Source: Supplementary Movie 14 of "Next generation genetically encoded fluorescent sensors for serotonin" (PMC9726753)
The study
The authors build sDarken, a family of serotonin sensors made from the human 5-HT1A receptor and circularly permuted GFP, and test them in HEK cells, brain slices and living mice. sDarken is bright when unbound and gets dimmer when it binds serotonin.

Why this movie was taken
It is an example two-photon recording in an awake, head-fixed mouse trained to run on a linear treadmill (360 cm belt) and lick for oat milk in three textured reward zones. sDarken was delivered by AAV under the neuronal synapsin promoter; the text places this recording in layer 2/3 of the prefrontal cortex, imaged through a cranial window. Left: traces numbered 1-4, apparently fluorescence of the matching regions, with a moving red dashed line that seems to mark the current time. Middle: sDarken fluorescence in greyscale with four circled regions, 1-4. Right: camera view of the mouse. Label: 3 x speed. Acquisition was 30.3 frames per second; no clock or scale bar is visible, and the trace scaling is not stated.

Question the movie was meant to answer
Does sDarken fluorescence change in individual small regions of the field while the mouse performs the task, and how does any change relate to its behaviour?

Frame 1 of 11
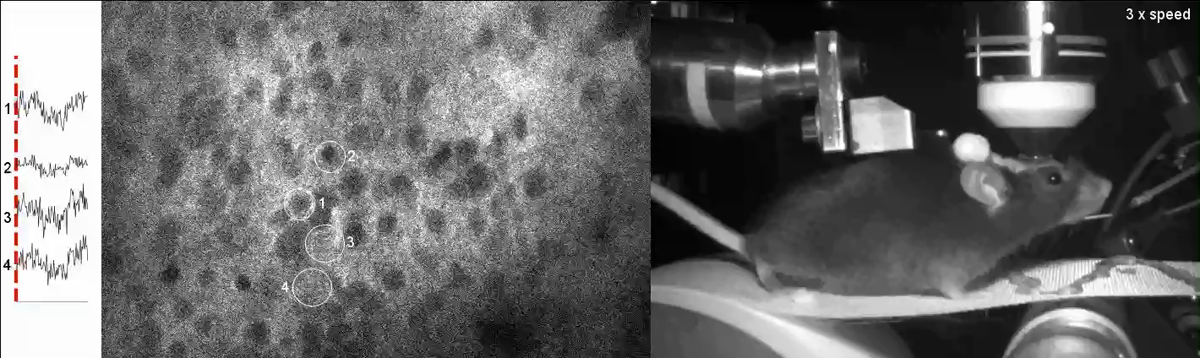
Neurons in layer 2/3 of the mouse prefrontal cortex carry sDarken in their plasma membrane, where its 5-HT1A receptor domain faces the extracellular fluid. Their dendrites and axons pack the neuropil with labelled membrane, so it glows, while the cell bodies appear as dark discs because their interiors hold little sensor. Regions 1 and 2 each enclose such a soma, with a dim interior inside a brighter rim; 3 and 4 cover mostly neuropil or soma borders.

From other work, serotonin reaches cortex through raphe axons, most of whose varicosities in frontal cortex lack a synaptic contact, so much of it acts by diffusion as well as at synapses (PMC10704479). Raphe activity has been linked to arousal, motor activity, waiting and reward (PMC4738365). Binding dims sDarken, so a falling trace would report rising serotonin, and recovery would report unbinding as serotonin is cleared. The experiment asks whether such changes follow running and licking, and whether they are local or shared.

At the start, the time cursor sits at the left edge of the traces, so this first image gives the starting brightness against which each region is judged. The mouse is crouched on the belt with its snout near what is probably the lick spout; one frame cannot show whether it is running or still.

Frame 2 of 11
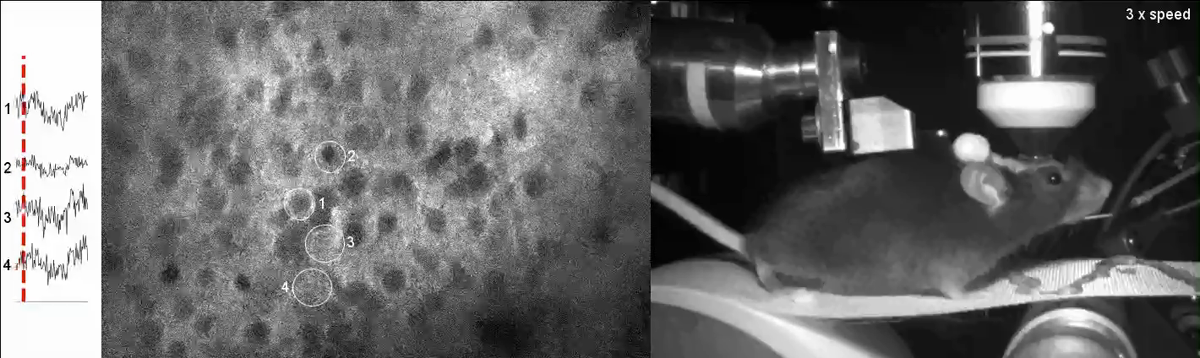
Serotonin around these neurons probably stays close to its starting level over this interval, with no shared dimming of sDarken. The time cursor has crossed roughly the first tenth of the traces, where all four regions fluctuate without a sustained fall, and the neuropil in the image holds its brightness within about 1%. Jitter this fast is probably mostly detection noise, so I would not read it as individual release events.

The mouse holds the same crouch, with its snout still by the probable spout and the belt texture in the same place beneath it. It therefore appears to be standing still, which makes this stretch a useful behavioural baseline, although two frames could miss brief licks and cannot separate resting from waiting. The somata keep their positions within the circles, so there is no lasting tissue shift here.

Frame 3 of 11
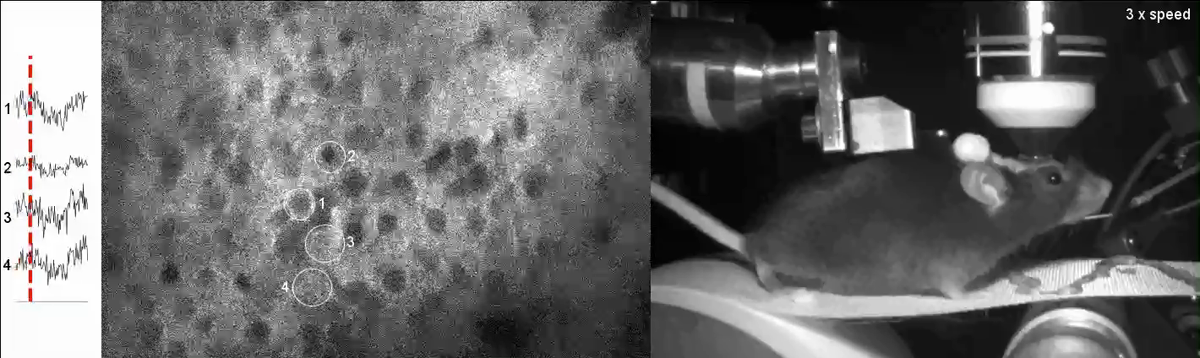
Extracellular serotonin probably remains near baseline around these neurons, as sDarken shows no sustained dimming common to all four regions. The time cursor has moved to roughly a fifth of the way along the traces. Over this stretch region 1 sags for longer than its point-to-point jitter and then returns to a local high, while region 2 stays flat and regions 3 and 4 show only small, noisy falls. A brief, weak serotonin pulse confined to the membranes around region 1 is possible, but nothing in the image confirms it, and slow noise in one small region would look the same. Diffusing serotonin would be expected to reach neighbouring membranes too, which makes me favour noise.

The mouse keeps its crouch with the belt pattern unchanged beneath it, so it still appears to be standing still, and the somata remain aligned with their circles. The sensor therefore reaches the end of this interval from a behaviourally quiet baseline, although sampled frames could miss licking or small postural changes.

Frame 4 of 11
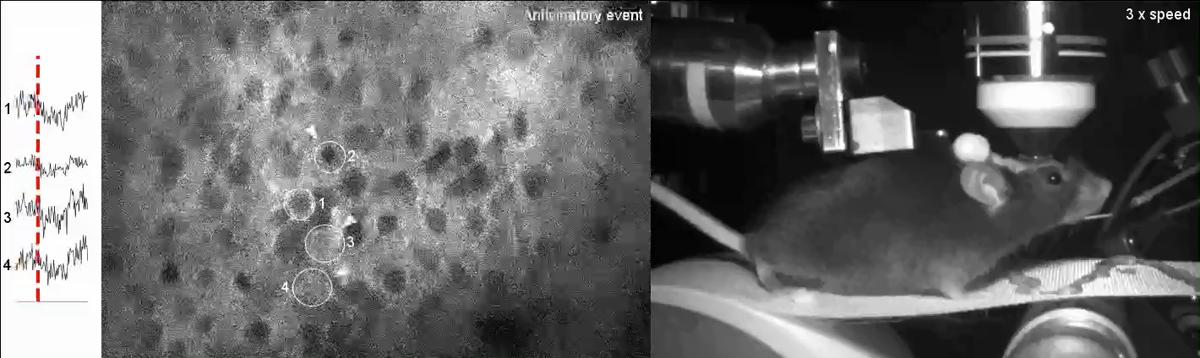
Serotonin is at most just beginning to rise around these neurons. The time cursor is now nearly a third of the way along, and only region 2's trace has begun to turn down; region 1 is still at its early high, and regions 3 and 4 hold their earlier level. The neuropil in the image is as bright as before. The authors already add a label, partly legible and probably reading "Anticipatory event", with arrowheads appearing beside the regions, so their event starts at or just before the dimming becomes clear. Those bright marks are annotation, not sites of release.

The mouse holds its posture over an unchanged stretch of belt, and the somata stay aligned with their circles. The event is therefore marked without visible running or a lasting tissue shift, although blood-flow changes or brief licking could be missed.

The label suggests that the mouse is waiting for reward rather than merely resting. In other work on freely moving mice trained to wait for sucrose, most raphe serotonin neurons fire tonically during the wait (PMC4738365), which could drive release here, but no reward or lick is visible.

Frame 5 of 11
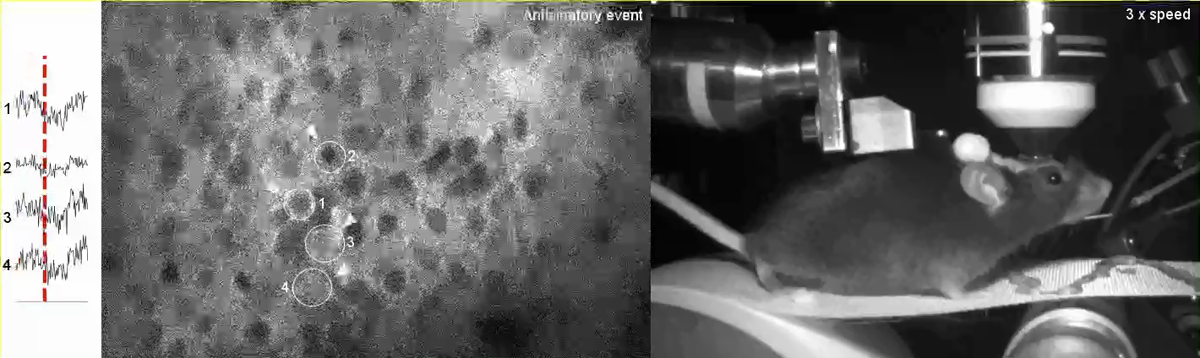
Serotonin around these neurons has probably begun to rise, binding sDarken and dimming it, though not everywhere at once. The time cursor is now about two-fifths along, and the stretch just crossed contains a fairly quick step down in regions 1 and 3, while region 2 continues the fall it had started. Region 2's step is small but clear against its quieter baseline. Region 3 makes its single lowest excursion just before the cursor. Region 4 has only drifted down slightly. The staggered falls could mean that serotonin reaches these membranes at different times, from different release sites or by diffusion, but the noise makes the order uncertain.

The image itself has barely dimmed in this part of the field, under 1%; heavy compression in these frames can delay such small changes, so the evidence here is the traces. The mouse keeps the same posture over the same belt texture and the somata stay within their circles, which again argues against running or a lasting sideways shift. The anticipation label remains and no lick is visible, so the timing fits reward expectation without proving it.

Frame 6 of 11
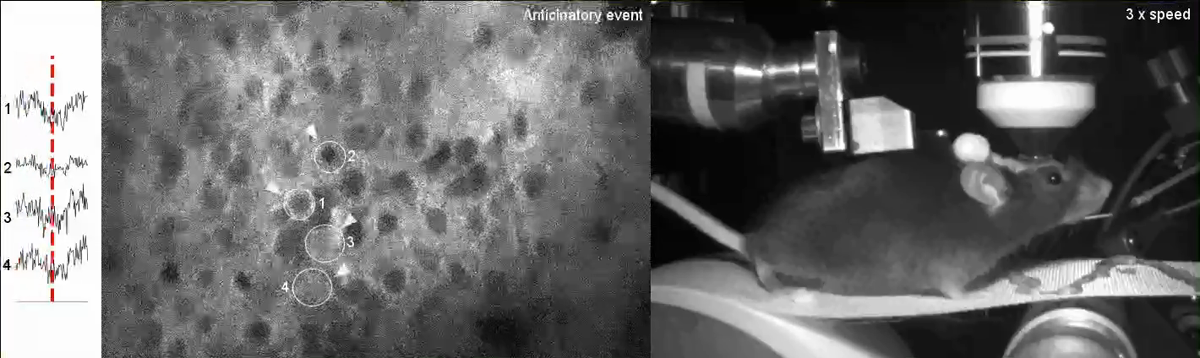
Serotonin around these neurons has probably now risen across all four regions, with much of the change held for as long as release keeps pace with uptake and diffusion. The time cursor is at about the midpoint of the traces. Region 4 makes its main step down in this stretch, the last of the four to do so, while region 1 drifts lower, region 2 passes its lowest values and region 3 fluctuates around its reduced level. None has recovered.

The tissue around the regions now also dims slightly in the image, by about 2%, while neuropil farther away keeps its brightness. That points to a local change rather than one of the whole field.

Region 2's shallower dip need not mean less serotonin there. Its circle is largely filled by a dark soma interior, so surface sensor may contribute less of its signal, and the trace scaling is unknown.

The mouse still holds its posture over the same belt texture, so the dimming persists without visible running. The anticipation label fits sustained waiting, but reward expectation remains an inference. A local blood-flow change could still contribute.

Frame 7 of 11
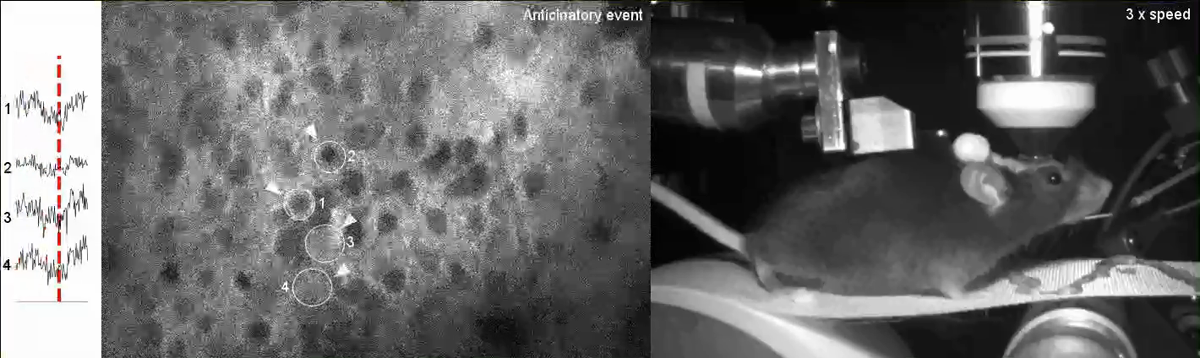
Serotonin probably remains raised in one patch of this cortex, with release still offsetting uptake and diffusion. The cursor is now about three-fifths of the way along, and over the stretch just crossed all four regions fluctuate around their reduced level without a sustained rise.

The dimming is visible in the image once brightness is compared over time. Neuropil in and around regions 1, 3 and 4, and beyond region 4, is about 3% dimmer than before and after the event, over a band several somata wide, while neuropil farther from the regions stays within about 0.3% of its usual level. A change of laser power, bleaching or a uniform focus shift should dim the whole field, so these become unlikely. Local release, or a local group of active raphe axons, would fit. So would a widening blood vessel above this patch: other work finds such occlusion in layer 2/3 with plain GFP, unevenly over the cortex (PMC12119086).

The change is small, so probably only some of the sensor is bound and the flat trough more likely reflects steady serotonin than a saturated sensor, though this is a guess. The mouse keeps its posture on unmoved belt, with no visible lick or reward, as sustained waiting would predict.

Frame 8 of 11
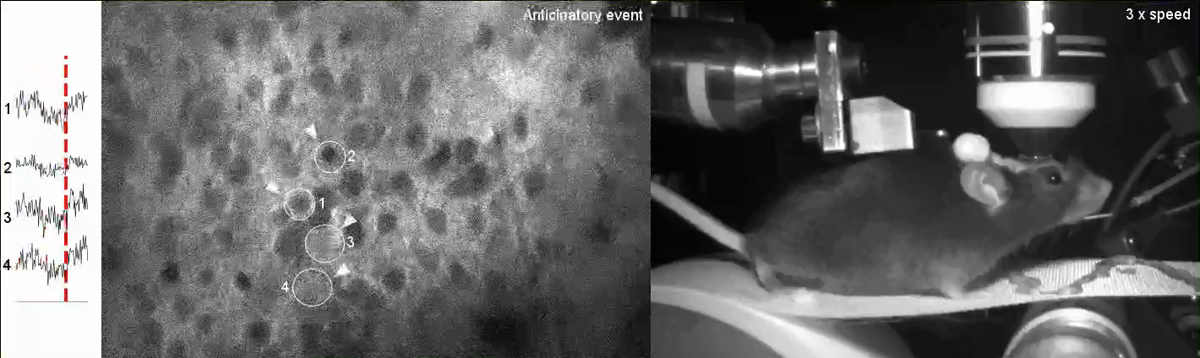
Serotonin around these neurons has probably passed its peak and is starting to fall, letting sDarken release it and brighten. The cursor is now about seven-tenths along, having just crossed region 1's lowest point and brief low excursions in regions 2 and 3. Region 1 has begun to climb from that low, while the other three have hardly left the trough, so recovery is only beginning. The dimmed patch in the image is also lightening, from about 3% to about 2% below its usual brightness, while the rest of the field hardly changes.

The likely cause is that raphe release drops below the rate of removal by transporter uptake and diffusion. The traces should lag the true fall in serotonin, because bound sensor must first unbind. A local vessel narrowing again could look similar.

The mouse still holds its posture on unmoved belt under the anticipation label, with no visible lick or reward. The turn toward recovery therefore has no visible movement to explain it.

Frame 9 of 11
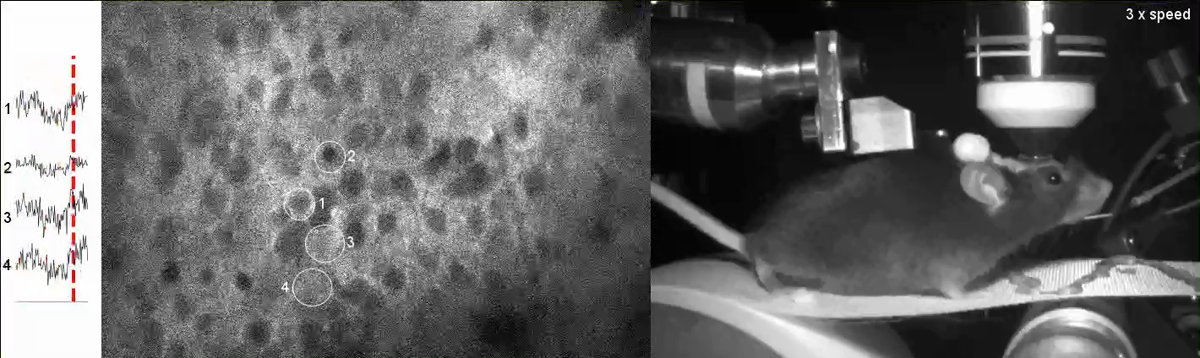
Serotonin around these neurons has probably fallen back toward its starting level, freeing bound sDarken to brighten again. The cursor is now about four-fifths along and has crossed the upturn. Regions 2, 3 and 4 rise close together and are back to about their starting level, with a smaller absolute change in region 2; region 1 climbs more gradually and has regained only part of its loss. The near-simultaneous rise in three regions suggests that release dropped fairly sharply there, so that uptake and diffusion could clear serotonin quickly. Slower clearance around region 1 is possible, but so is noise. The dimmed patch in the image is also recovering, though not yet fully.

The authors' anticipation label and arrowheads have disappeared, so they place the end of the event close to this recovery. If they set those limits from the fluorescence, the match is not independent evidence for anticipation. The mouse keeps its posture on unmoved belt, with no visible lick or reward, so what ended the signal remains unclear; waning expectation is one guess. The somata still sit within their circles, but a local blood-flow change remains possible.

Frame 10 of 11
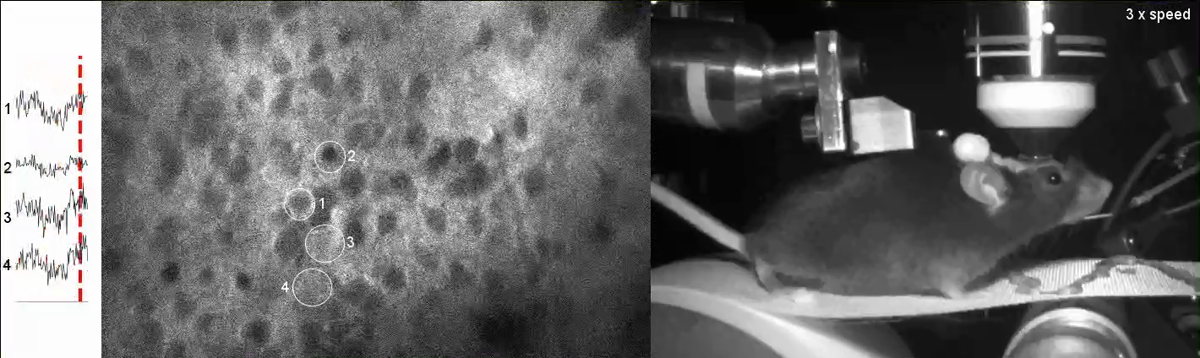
Serotonin around these neurons has probably settled back near its starting level, with release and uptake balanced again. The cursor is now about nine-tenths along. Over the stretch just crossed, regions 2, 3 and 4 hold their recovered level with the usual jitter, and region 1 completes its slower climb back to the level it had at the start. Regions 3 and 4 sit at or slightly above their starting level, and the patch that had dimmed in the image is again as bright as before the event.

A recovery that lasts shows that the neurons kept their pool of working sensor. Loss of sensor from the membrane by internalisation, like bleaching, would probably have left the signal low. A reversible local blood-flow change is not excluded, although the somata sit where they did before.

The mouse keeps the same posture on unmoved belt, as it did during both the baseline and the trough. Posture and running therefore do not distinguish high from low sensor signal here, leaving an internal state such as expectation, or unseen licking, as possible drivers.

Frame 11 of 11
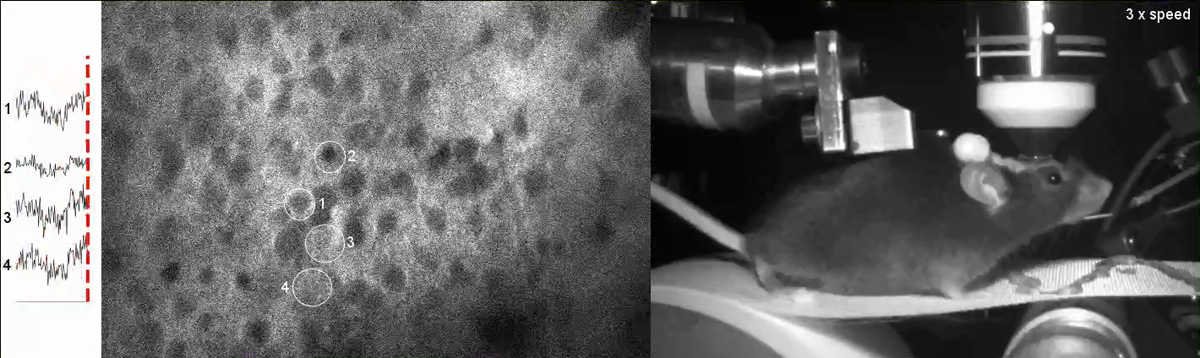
Serotonin around these neurons probably stays at or near its starting level to the end of the recording. The cursor reaches the end of the traces, where no second dip begins. Region 4 climbs further and ends clearly above its starting level, region 3 slightly above, while regions 1 and 2 finish near theirs; the image patch ends about 1.6% brighter than usual while the rest of the field ends slightly dimmer. Serotonin there may have fallen below its starting level, though slow drift or blood flow could do the same. Resting serotonin is unknown, so the occupancy of the sensor cannot be stated.

Taken together, neighbouring regions report one slow, reversible dimming in a patch several somata across, not in the whole field. This fits serotonin rising locally and spreading among neighbouring cells, and the authors describe the clip as a local change preceding a reward. The mouse ends in the same posture on unmoved belt, so visible running does not explain the event, and this clip does not test how running affects serotonin. Repeated trials aligned to licking, and a sensor that cannot bind serotonin, would help separate release from local blood-flow changes.

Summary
Neurons in layer 2/3 carry sDarken on their membranes, so dendrites and axons make the neuropil bright while cell bodies look dark. Serotonin binding dims the sensor, and uptake, diffusion and unbinding restore it. With no clock, times are given as fractions of the traces. From frames 1 to 3 (the first fifth), sDarken fluctuated around its starting level while the mouse stood still, apart from a brief sag in region 1. Under the authors' anticipation label, region 2 began to dim around frame 4 (0.31), regions 1 and 3 just after it (0.36), and region 4 last (0.44). All four stayed low through frame 7 (three-fifths), probably because release balanced removal. Region 1 began to recover before frame 8; the other three rose together shortly after it (about 0.73 to 0.75) and were back by frame 9, while region 1 finished by about frame 10. Region 4 ended above its start. The image shows the dimming too, about 3% in a patch around the regions at frame 7, with neuropil farther away almost unchanged. The simplest reading is one transient, local serotonin rise, although a local blood-flow change could mimic it.

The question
The movie answers this partly. sDarken fluorescence does change in small regions: all four traces fall between about frames 4 and 6 and recover between frames 8 and 10, least strongly in region 2. The image supports this weakly but independently of the drawn traces, and shows that the change is local, so bleaching, laser drift or a uniform focus change are unlikely causes. The relation to behaviour is weaker. In every sampled frame the mouse keeps its posture on unmoved belt, so visible running does not explain the event. The camera view hardly changes at all, so breathing, whisking and licking cannot be judged. The label in frames 4 to 8 fits reward anticipation, and the authors describe the change as preceding a reward, but no reward or lick is visible and there is only one event. Serotonin during running is not tested.

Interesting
First, the dimming fills a patch several somata wide and spares most of the field. Serotonin may be released by a local group of raphe axons and spread between neighbouring cells, or a vessel above the patch may have widened. I am moderately sure that it is local and unsure of its cause: other groups found that GFP alone can mimic serotonin-sensor signals in awake cortex (PMC10853926) and that blood vessels shade layer 2/3 unevenly (PMC12119086). A non-binding sensor or a second-colour reference in the same patch would decide.

Second, the regions dim one after another but three of the four recover together. Release may build up unevenly and stop sharply, with clearance and unbinding fast enough to follow. My confidence is low, given noise and one event. Averaging many events, then repeating under a serotonin transporter blocker, would test whether uptake sets the recovery.

Third, region 2, over a soma, dips least. Its dark interior may contribute little sensor signal, it may lie at the edge of the dimmed patch, or serotonin may rise less there. Region 1 also encloses a soma yet dips deeply, so a soma alone does not explain it, and trace scaling is unknown. Comparing ΔF/F between soma rims and neuropil, during events and during uniform serotonin application in slices, would separate these.

